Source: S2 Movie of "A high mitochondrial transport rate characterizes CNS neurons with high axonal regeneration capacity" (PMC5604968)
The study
The authors grow embryonic day 18 mouse cortical neurons in microfluidic chambers that separate axons from cell bodies, cut the axons, and compare the transport of three cargos (mitochondria, synaptic vesicle precursors, late endosomes) in control neurons and neurons lacking PTEN and SOCS3, an established model of high regenerative capacity.

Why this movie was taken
It covers the synaptic vesicle cargo in regrowing axons 20 h after injury. Synaptophysin-EYFP, shown in greyscale, marks a pool of synaptic vesicle precursors. A title card introduces the control (PTENf/f; SOCS3f/f, no Cre). The caption implies that a co-deleted axon (PTENf/f; SOCS3f/f; Synapsin-Cre) is also shown; which genotype the last frame shows is not labelled there. Spinning disc confocal, 37°C; 60 frames, one every 2 s (about 2 min), played at 10 frames/s. Analysed stretches were 80–120 µm long, 150 µm from the axon tip. No scale bar or direction label is visible in the frames seen.

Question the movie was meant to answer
How do synaptophysin-positive vesicles move in injured axons, and does this differ between genotypes?

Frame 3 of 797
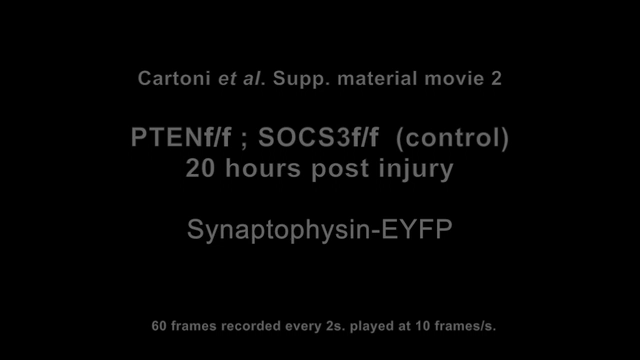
The system is the severed axon of a mouse cortical neuron, which must rebuild its tip using material made mostly in a distant cell body. Synaptophysin is a membrane protein of synaptic vesicles; tagged with EYFP, it marks their precursors, which leave the Golgi and travel along the axon. From other work, axonal microtubules point their plus ends toward the tip, so kinesin-3 motors such as KIF1A carry these precursors outward and dynein brings them back; cargos also pause, reverse or settle at presynaptic sites.

Losing PTEN releases the PI3K–mTOR growth pathway, and losing SOCS3 releases JAK–STAT3 signalling; together they give strong regrowth. The experiment asks whether that state also changes precursor traffic: how many vesicles move, which way and how fast. A 2 s interval over about 2 min suits cargos that travel at around a micrometre per second.

No axon is visible yet. The card announces the control, whose floxed genes remain intact without Cre, so both brakes should still be working. At 20 h after the cut, these axons should be past the immediate injury response and regrowing, but their vesicle traffic cannot be judged from this frame.

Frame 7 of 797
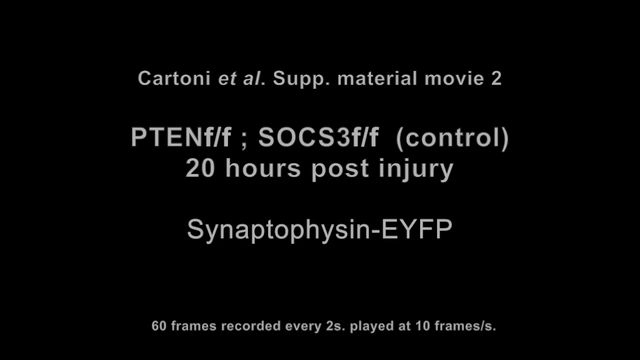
The control axon has still not appeared: the title card is only fading in, so these frames say nothing about how its vesicle precursors move.

What the recording can reveal depends on where it was made. The analysed stretch lies 150 µm behind the tip, in the axon shaft, so the synaptophysin signal there should mostly report precursors passing through or parked along the way, rather than their delivery into the growing end. A precursor running steadily at about 1 µm/s, a typical speed in other neurons, would need roughly 80–120 s to cross 80–120 µm. Two minutes is therefore enough to follow one long run, or to tell a paused vesicle from a moving one, but too short to show the axon's regrowth changing that traffic.

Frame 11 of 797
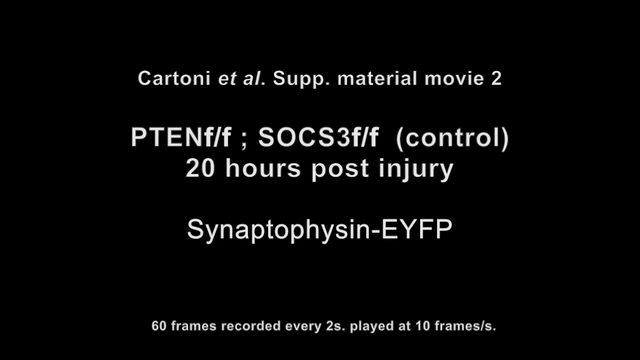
The control axon is still hidden behind its title card, so nothing has yet been shown of its vesicle traffic, and the intact PTEN and SOCS3 brakes cannot yet be linked to any pattern of movement.

The stated timing does set limits on what the motors can reveal. A precursor carried at about 1 µm/s, a typical speed from other neurons, would advance about 2 µm between recorded images. Sustained runs and long pauses should therefore be traceable, but a brief stop or a short tug-of-war reversal between kinesin and dynein could fall between images and merely look like slower transport. Playback is also 20 times faster than life, so vesicles that seem to race along the axon may be moving at ordinary motor speeds.

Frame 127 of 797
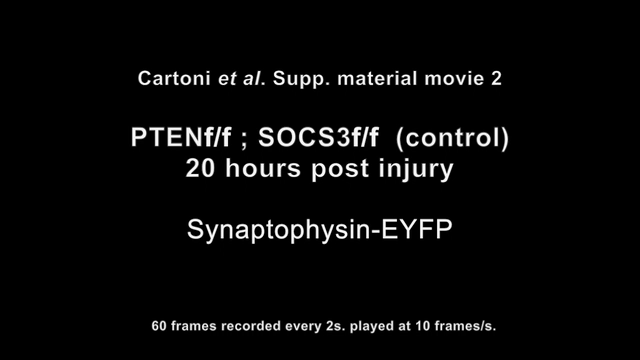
The control axon's vesicle precursors remain unseen: the title card stays up throughout this interval, so no biological time has passed on screen and nothing about their movement can be inferred.

When the axon appears, movement will be a safer guide than brightness. Synaptophysin-EYFP is an introduced reporter, so a brighter axon could simply belong to a neuron that expresses more of it, and one bright spot could be several precursors clustered together. The fraction of spots that move, their direction and their run lengths say more about kinesin and dynein activity, although strong overexpression could itself alter the traffic.

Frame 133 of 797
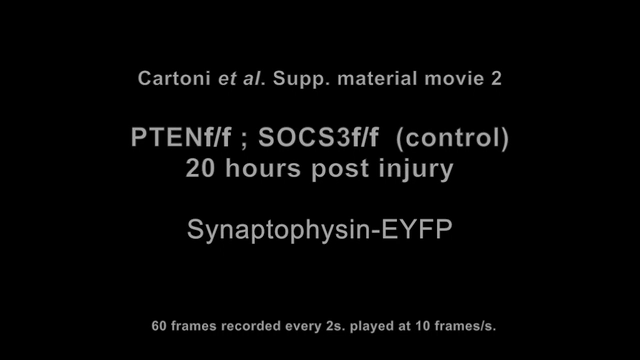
The control axon is still out of view: its title card is only fading out, so these frames add nothing about how its vesicle precursors move.

This control should not be read as an axon that cannot regrow. In other work, embryonic cortical neurons in culture often regrow after being cut even with PTEN and SOCS3 intact, unlike most adult central neurons. Its traffic will therefore probably show a baseline regrowth state, against which any effect of losing both brakes would be an added change rather than a simple switch from failure to growth.

Direction will need care too. Precursors moving opposite ways along the shaft would suggest that both kinesin and dynein are at work, but without knowing which end leads to the tip, neither stream could be called outward or returning.

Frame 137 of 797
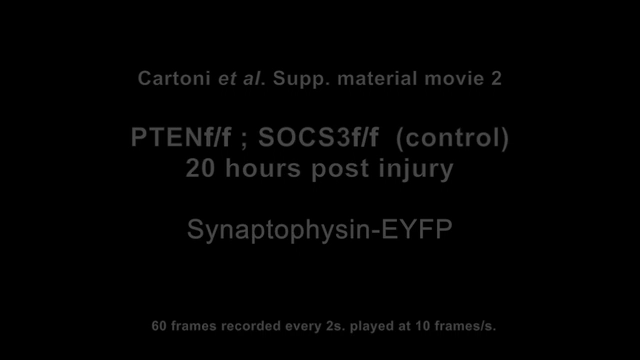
The control axon's vesicle precursors are still not visible: its title card has dimmed further but no axon has appeared, so these frames show nothing of how kinesin or dynein are moving them.

One point about supply will matter once the axon appears. At about 1 µm/s, a typical speed in other neurons, a steadily moving precursor would cover a millimetre in under 20 minutes. Twenty hours after the cut is therefore ample time for precursors released by the cell body after the injury to have reached the shaft. The population seen there will probably mix these recent arrivals with older precursors that were already parked in the surviving stump or are on their way back from the tip. Synaptophysin-EYFP marks them all alike, so movement alone will not reveal when a vesicle was made.

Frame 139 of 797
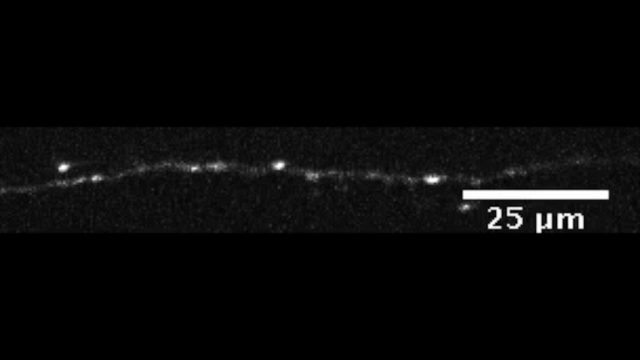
The control axon, identified by the preceding title card, holds its synaptic vesicle precursors in a few concentrated packets separated by dimmer stretches. Several bright synaptophysin spots, many roughly 10–25 µm apart, sit on a faint continuous line across about 110 µm of shaft. Because synaptophysin is a membrane protein, that line probably combines precursors too small or dim to resolve with some reporter in the axon's surface membrane.

The brightest spots, about 1.5–2.5 µm long, are far larger than a single vesicle of about 50 nm. They could be clusters parked at a pause site or forming presynaptic site, or multi-vesicle carriers, although optical blur also enlarges them; in young hippocampal axons, synaptophysin travels on vesicle aggregates 0.2–2 µm long (PMC6971973). Two spots lie a few micrometres off the shaft and may belong to a fine branch or neighbouring axon whose membrane is too dim to see.

This first image fixes starting positions only; motor activity cannot yet be judged.

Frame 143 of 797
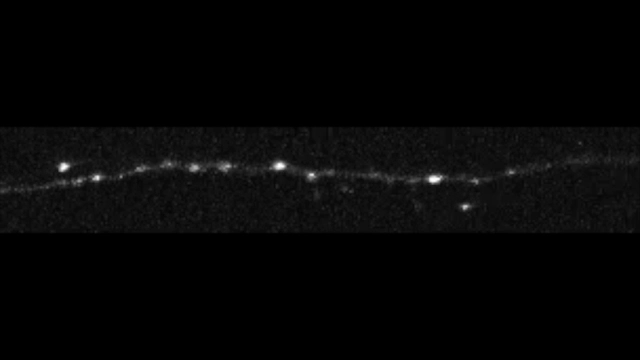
The control axon is holding its largest synaptophysin packets in place while at least one smaller packet probably moves between them. Over one recorded interval of 2 s, the brightest spots, including the two beside the shaft, stay within about half a micrometre of where they were. A precursor running at 1 µm/s would have gone about 2 µm, so these clusters are not on a fast run. They may be anchored, short of engaged motors, or held between opposing kinesin and dynein; so short a pause cannot separate these.

A dimmer smear between two parked packets peaks about 1.5 µm further along the shaft, close to 0.8 µm/s. Because the spots on either side of it hardly move, drift is not the cause, and a motor-driven packet is the likeliest reading. A single step cannot exclude noise or regrouping of dim vesicles, and neither direction relative to the tip nor a mobile fraction can be given yet.

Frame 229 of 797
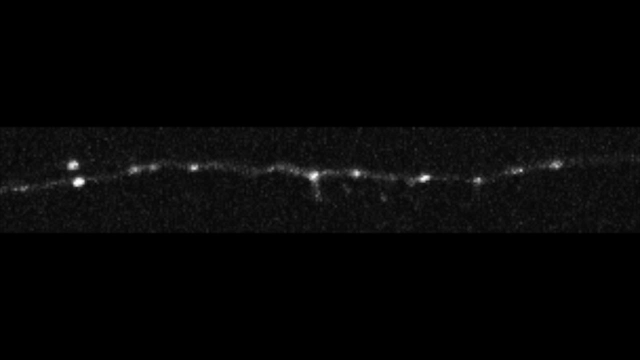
The control axon's synaptic vesicle precursors run both ways along the shaft in bursts broken by pauses. The smear seen moving earlier covers about 25 µm in some 35 s: it goes past a parked cluster, perhaps exchanging cargo there, lands on a mid-shaft cluster at about 20 s, and a portion then continues roughly 7 µm and parks. Near one end, another packet enters from beyond the stretch at about 1.2 µm/s, slows, and merges at about 50 s with a neighbour that has backed up 3 µm to meet it. Opposed steps suggest that both kinesin and dynein are engaged, with outward still undefined. The bursts reach ordinary motor speed; the pauses pull the averages below it.

The shaft also exchanges cargo with fine side processes. The isolated spot beside the axon travels about 4.5 µm to the shaft within 10 s and stops at the junction. At about the same time, cargo left at the mid-shaft cluster moves nearly 3 µm out into a side process, then creeps back to the shaft over the next 12 s or so, leaving fainter signal behind. Compact spots that move out and back favour real entry into branches over a change of focus.

The clusters that earlier looked held in place were therefore only partly parked: they trade material with passing precursors.

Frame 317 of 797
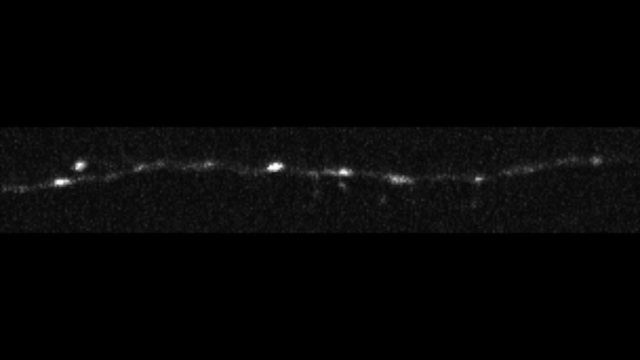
The control axon's large precursor packets turn out to be parked cargo rather than fixed sites: after long pauses they restart and can reverse. The mid-shaft cluster brightens while the side process beside it fades, so cargo probably drains back from the branch. It stays put for about 45 s, then nearly all of it runs 6–7 µm in about 12 s, meeting a dimmer packet that had been moving the opposite way; little remains behind. Moving as a unit suggests a large carrier or tethered group, released from an anchor or freshly gripped by motors.

A packet further along hops about 2 µm one way, pauses for some 30 s, then backs up 5 µm to join a dimmer one, consistent with a switch in the dominant motor on one cargo. Near one end, a third packet also leaves after a long wait. All three travel the same way in the final 10 s, at roughly 0.25–0.55 µm/s. A packet on the shaft between the second one and the far end stays within half a micrometre, which rules out sample drift.

Traffic remains bidirectional: another packet moved oppositely, off the far end, and a few seconds later a packet came back in from there at over 1 µm/s and parked about 5 µm inside, perhaps the same one reversed.

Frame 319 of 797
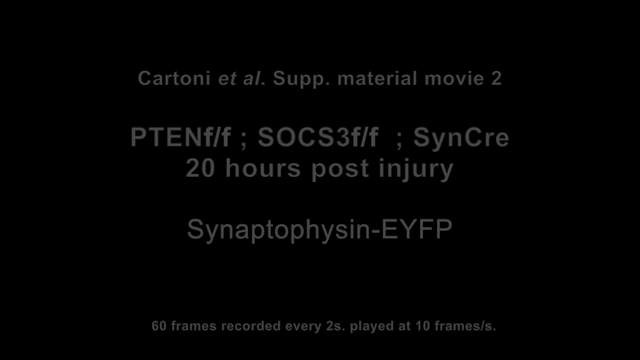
The control axon's two minutes are over, and the new card announces an axon from a PTENf/f; SOCS3f/f; SynCre neuron, also 20 h after the cut. No vesicle traffic is visible yet. The control's baseline is mostly parked packets, with bursts both ways of about 5 to 25 µm and late restarts.

Synapsin-driven Cre should delete both genes in neurons, although the card cannot show how much PTEN or SOCS3 protein remains in this particular cell. Their loss could act on traffic at two levels. Higher mTOR and STAT3 activity might make the cell body produce more precursors, motors or adaptors. PI3K–Akt signalling also restrains GSK3, which in other systems alters kinesin activity and microtubule stability. More supply would probably show as more packets passing; altered motors or tracks, as longer runs, shorter pauses or higher speed. Unchanged traffic is equally possible, and one axon per genotype can illustrate a difference but not establish it.

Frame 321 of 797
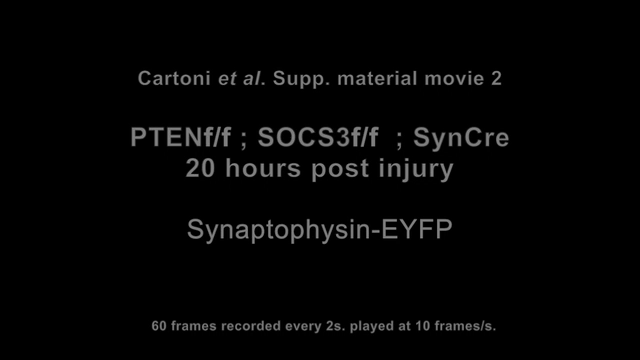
The co-deleted axon's vesicle precursors are not yet visible: its card is still fading in, so nothing can be compared with the control.

Timing of gene loss will affect how that comparison reads. The synapsin promoter switches on as neurons differentiate, so Cre probably removed both genes before the axon was cut, although existing PTEN and SOCS3 protein must decay afterwards. Any traffic difference at 20 h could then predate the injury, because the axon may have grown with altered signalling, rather than being a response to the cut. An uninjured axon of each genotype would be needed to separate these. The control's long pauses also matter: a two-minute window catches few restarts per packet, so a modest change in how often motors re-engage could easily be missed or mimicked by chance.

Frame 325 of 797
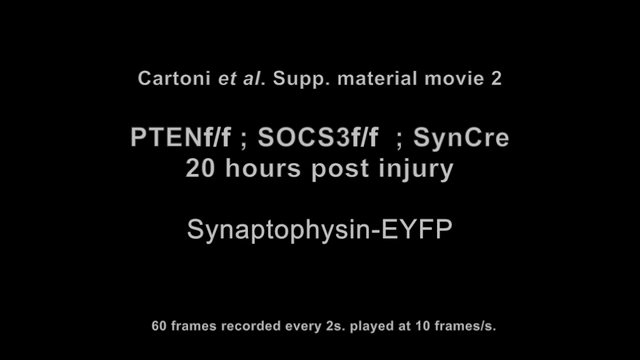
The co-deleted axon's vesicle precursors are still out of view: the title card is only brightening, so these frames give no evidence on whether losing PTEN and SOCS3 changes their movement.

The age of the shaft could also affect the comparison. The analysed stretch is set by its distance from the tip, not from the cut. An axon averaging more than about 7.5 µm/h since injury would have built over 150 µm in 20 h, putting at least part of that stretch in new growth, whereas a slower axon would still be sampled in its old stump. If the co-deleted axon regrew faster, its precursors might run along younger microtubules with fewer established presynaptic sites to park at. Shorter pauses could then reflect newer shaft rather than a direct effect of the deleted genes on motors. The position of the cut is not shown for either axon, so this remains a guess.

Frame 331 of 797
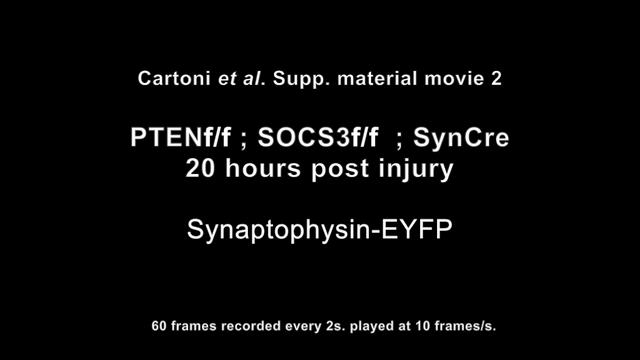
The co-deleted axon's vesicle precursors have still not appeared: its title card has only reached full brightness, so losing PTEN and SOCS3 cannot yet be tied to any change in traffic.

The choice of cargo matters for what any difference would mean. In other neurons, synaptic vesicle precursors rely mainly on KIF1A, recruited through adaptors such as Arl8 (PMC10527734), whereas mitochondria rely largely on kinesin-1 through Miro and TRAK; dynein serves both. If the growth state altered something shared, such as microtubule tracks or dynein, precursors should feel it along with the other cargos. If it changed an adaptor found only on mitochondria, precursors could keep the control's pattern of long parking broken by bursts both ways. An unchanged pattern here would therefore not mean that transport as a whole is unaffected, and this movie alone cannot test the other cargos.

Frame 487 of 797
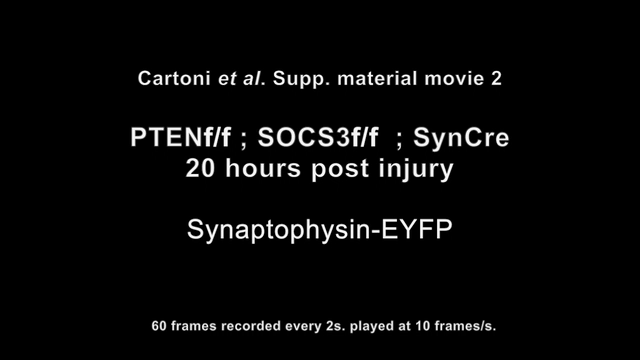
The co-deleted axon's vesicle precursors are still hidden behind the title card, so no biological time has passed on screen and the control's pattern of long parking broken by bursts both ways has nothing to be compared with yet.

The parked packets may be the most telling feature to compare. In other neurons, growing and building presynaptic sites partly oppose each other: proteins of the transmitter release machinery, such as Munc13 and the calcium channel subunit α2δ2, restrain axon regrowth in adult sensory neurons. If losing PTEN and SOCS3 pushes the axon toward growth, its precursors might settle less often along the shaft, leaving fewer or smaller stationary clusters even if kinesin and dynein run at the same speed. Equally, parking could be set locally by anchors and microtubule ends that the two deletions leave untouched, and the clusters would then look like the control's.

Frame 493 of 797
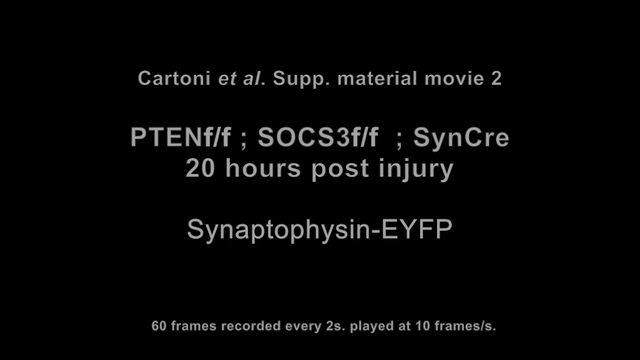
The co-deleted axon's vesicle precursors are still not visible: its title card is only beginning to fade out, so these frames give no evidence on how losing PTEN and SOCS3 affects their movement.

What this cargo does for the axon also matters for what to expect. In other growing neurons, much of the new surface membrane at the tip comes from other carriers, such as those using the fusion protein VAMP7 or the exocyst tethering complex, while synaptic vesicle precursors mainly supply future transmitter release sites. An axon could therefore regrow faster without sending more synaptophysin packets outward, and control-like traffic would not mean that this axon had failed to enter a growth state. Conversely, busier packets would not show that these vesicles were feeding the tip, since the recorded stretch of shaft lies well behind it.

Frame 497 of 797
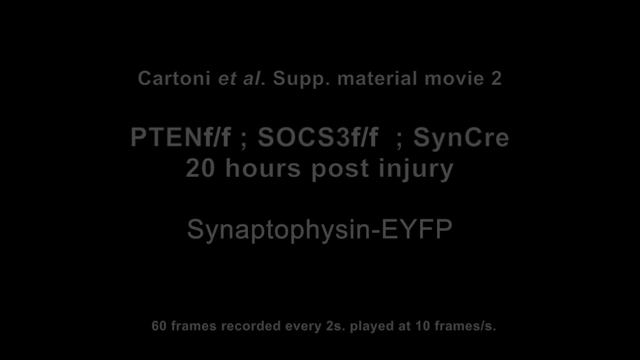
The co-deleted axon's vesicle precursors are still out of view: its title card has dimmed further but no axon has appeared, so whether losing PTEN and SOCS3 changes their traffic remains open.

One feature of the control is worth carrying forward. Three of its packets were moving the same way late in the recording, although a neighbour stayed parked. That could be chance, or a signal shared along the shaft may have favoured one motor on several cargos at once. Calcium is one candidate: in other neurons, calmodulin helps KIF1A bind dense-core vesicles, though whether this applies to synaptophysin carriers here is a guess. Restarts scattered in time and direction in the co-deleted axon would fit packet-by-packet control of motors. Grouped restarts would make a shared cue more plausible, but with so few packets neither pattern would be decisive.

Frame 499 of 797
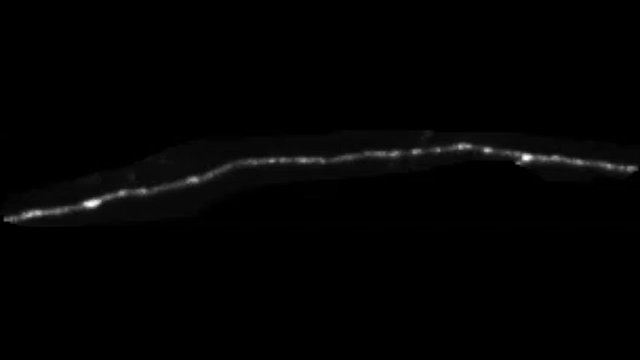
The co-deleted axon, identified by the preceding card, spreads its synaptic vesicle precursors more evenly than the control did at its start. More than a dozen small synaptophysin spots, many only a few micrometres apart if the magnification is similar, sit on a nearly continuous bright shaft. Only two large clusters stand out, one toward each end of the stretch.

This pattern would fit more precursors in transit, or fewer gathering into big parked packets, as might be expected if growth signalling discourages settling. It would fit equally well with higher reporter expression, more label in the surface membrane, or a different display contrast, any of which would raise the signal between clusters.

One cluster bulges slightly to the side of the shaft, perhaps a swelling or the base of a branch, but the image is blanked outside a narrow strip, so side processes could be missed. One image shows no movement, so motor activity cannot yet be compared.

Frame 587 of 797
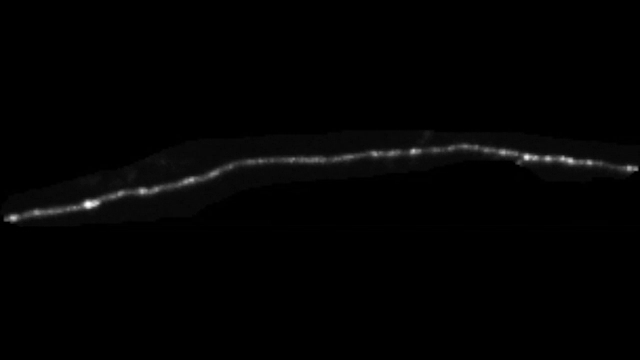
The co-deleted axon sends one of its two large precursor clusters on a short trip and then takes most of it back. If magnification matches the control, the cluster sits still for about 10 s, shifts 3 µm along the axon over the next 10 s and loosens there. At about 28–30 s its old site brightens again to roughly four fifths of the starting level, just as the displaced signal falls, so most of the cargo probably reversed at close to 1 µm/s. The rest may have spread into the small packets that lie over the next 10 µm, though packets were already there. The side bulge stays behind throughout, which favours a fixed structure such as a branch base over part of the cargo; that site may be where motors tend to let go.

On the other side of it, a packet that had been parked for about 35 s sets off toward the site and covers some 7 µm by the end of the interval, passing or absorbing a smaller parked one on the way. At the opposite end of the stretch, signal brightens because a packet peels off a nearby group and moves about 3 µm toward that end.

The other large cluster barely moves, as does a smaller mid-shaft packet, so parking persists without PTEN and SOCS3. So far the traffic is interrupted and broadly like the control's.

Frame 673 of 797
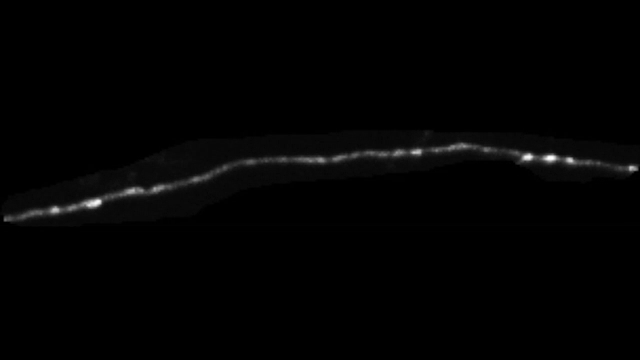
The co-deleted axon passes a precursor packet through the cluster site beside the side bulge, so this site slows cargo without holding it all. If the scale matches the control, the packet already on its way creeps another 1–2 µm, stalls beside the site for about 30 s, then enters it at about 100 s and brightens it. Within a few seconds a packet leaves from the other side and runs 3–4 µm, by about 112 s, to a packet that had come the opposite way, and the two make a second bright cluster. The packet that leaves may be the one that arrived or other cargo handed on. An anchor, microtubule ends or a branch base could make motors let go here.

Other packets move both ways. One runs about 7 µm to the parked mid-shaft packet and brightens it by about 80 s; another moves roughly 7 µm in 10 s. Toward the far end, one drifts several micrometres over most of a minute, and the new spot near the other large cluster has come about 4 µm from nearer the end of the stretch. The large cluster itself shifts less than 1 µm.

This weakens the earlier idea that losing PTEN and SOCS3 discourages settling: this axon, like the control, shows parking, bursts and merging, though one axon per genotype cannot exclude a difference.

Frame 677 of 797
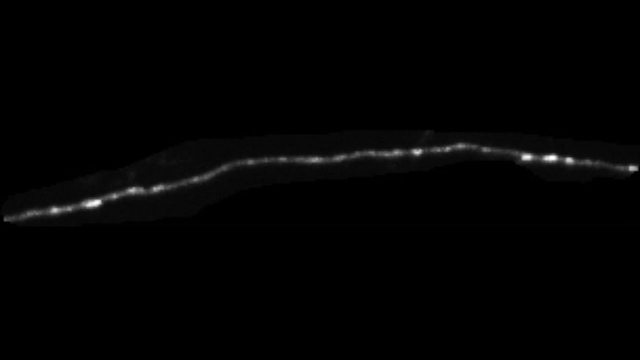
The co-deleted axon is holding its main precursor clusters in place, with perhaps a little movement of smaller cargo between them. Over about one recorded interval (2 s or slightly more), the refilled cluster by the side bulge, its newly condensed neighbour and the large cluster toward the other end all stay within about half a micrometre of their positions. None is on a sustained fast run, so the recent regrouping has at least not reversed.

A small spot now stands out roughly 4 µm from that last cluster, where the shaft was dimmer. A precursor could have reached it at ordinary motor speed from a packet about 3 µm away, but that packet remains, no path is visible, and noise or focus could produce the same change.

By playback timing the two minutes are nearly over. As in the control, most large packets are parked at any given moment, and this brief interval adds no evidence for a genotype difference.

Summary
Cortical axons rely on motors, probably KIF1A outward and dynein back, to carry synaptic vesicle precursors made mainly in the cell body. Both axons were filmed 20 h after injury, for about 2 min each; distances in the co-deleted axon assume the control's scale.

The control axon (frames 139–317) kept most synaptophysin packets parked, broken by bursts both ways. In the first minute, one packet's cargo covered about 25 µm in 35 s, via a mid-shaft cluster, and parked; another entered at about 1.2 µm/s and merged with a neighbour. Cargo entered the shaft from one side process and made a brief trip into another. In the second minute, one packet left the far end, one reversed, and three travelled the same way late at roughly 0.25–0.55 µm/s, including the mid-shaft cluster after a long rest.

The co-deleted axon (499–677) began with more evenly spread precursors. One cluster waited about 10 s, moved 3 µm, and mostly returned by about 30 s. A packet parked nearby then approached, stalled about 30 s and entered that site at about 100 s; cargo left the other side within seconds and joined a second cluster. Other packets ran up to about 7 µm either way, while another large cluster barely moved.

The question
The movie answers this partly. Precursors move by long pauses, bursts, reversals, merging and splitting. In the control, frames 139–229 show the longest run and opposed steps, and 229–317 show a reversal and late restarts. In the co-deleted axon, 499–587 show the cluster's trip and return, and 587–673 passage through the site. No packet could be followed across a whole stretch. Outward and returning traffic cannot be told apart because the tip direction is unmarked.

Both axons show broadly similar interrupted traffic, so I see no clear genotype effect. The longest and fastest runs I could trace were in the control, but the brighter shaft of the co-deleted axon hides small packets. The more even signal at frame 499 could reflect reporter expression or contrast. One axon per genotype cannot establish a difference or its absence.

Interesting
1. In the co-deleted axon, one site beside a side bulge regained its cluster, then took in a packet and released cargo on the other side (499–587; 587–673). A branch base, microtubule ends or forming presynaptic site may slow precursors there. I am fairly sure of the events, unsure of the cause. Test: longer imaging with membrane, bassoon and microtubule plus-end markers, and photoactivating single packets to follow them through.

2. Cargo made short trips and came back: into a side process in the control (by 229), along the shaft in the co-deleted axon (499–587). A retaining site or a quick switch between motors could return it; the link between the two cases is a guess. Test: image the packets faster while lowering dynein or KIF1A activity, in many axons.

3. Three control packets moved the same way late on, while a neighbour stayed parked (by 317). A shared cue such as calcium may bias motors, but chance is quite possible. Test: image calcium with synaptophysin, compare restart times with shuffled data, then buffer calcium.

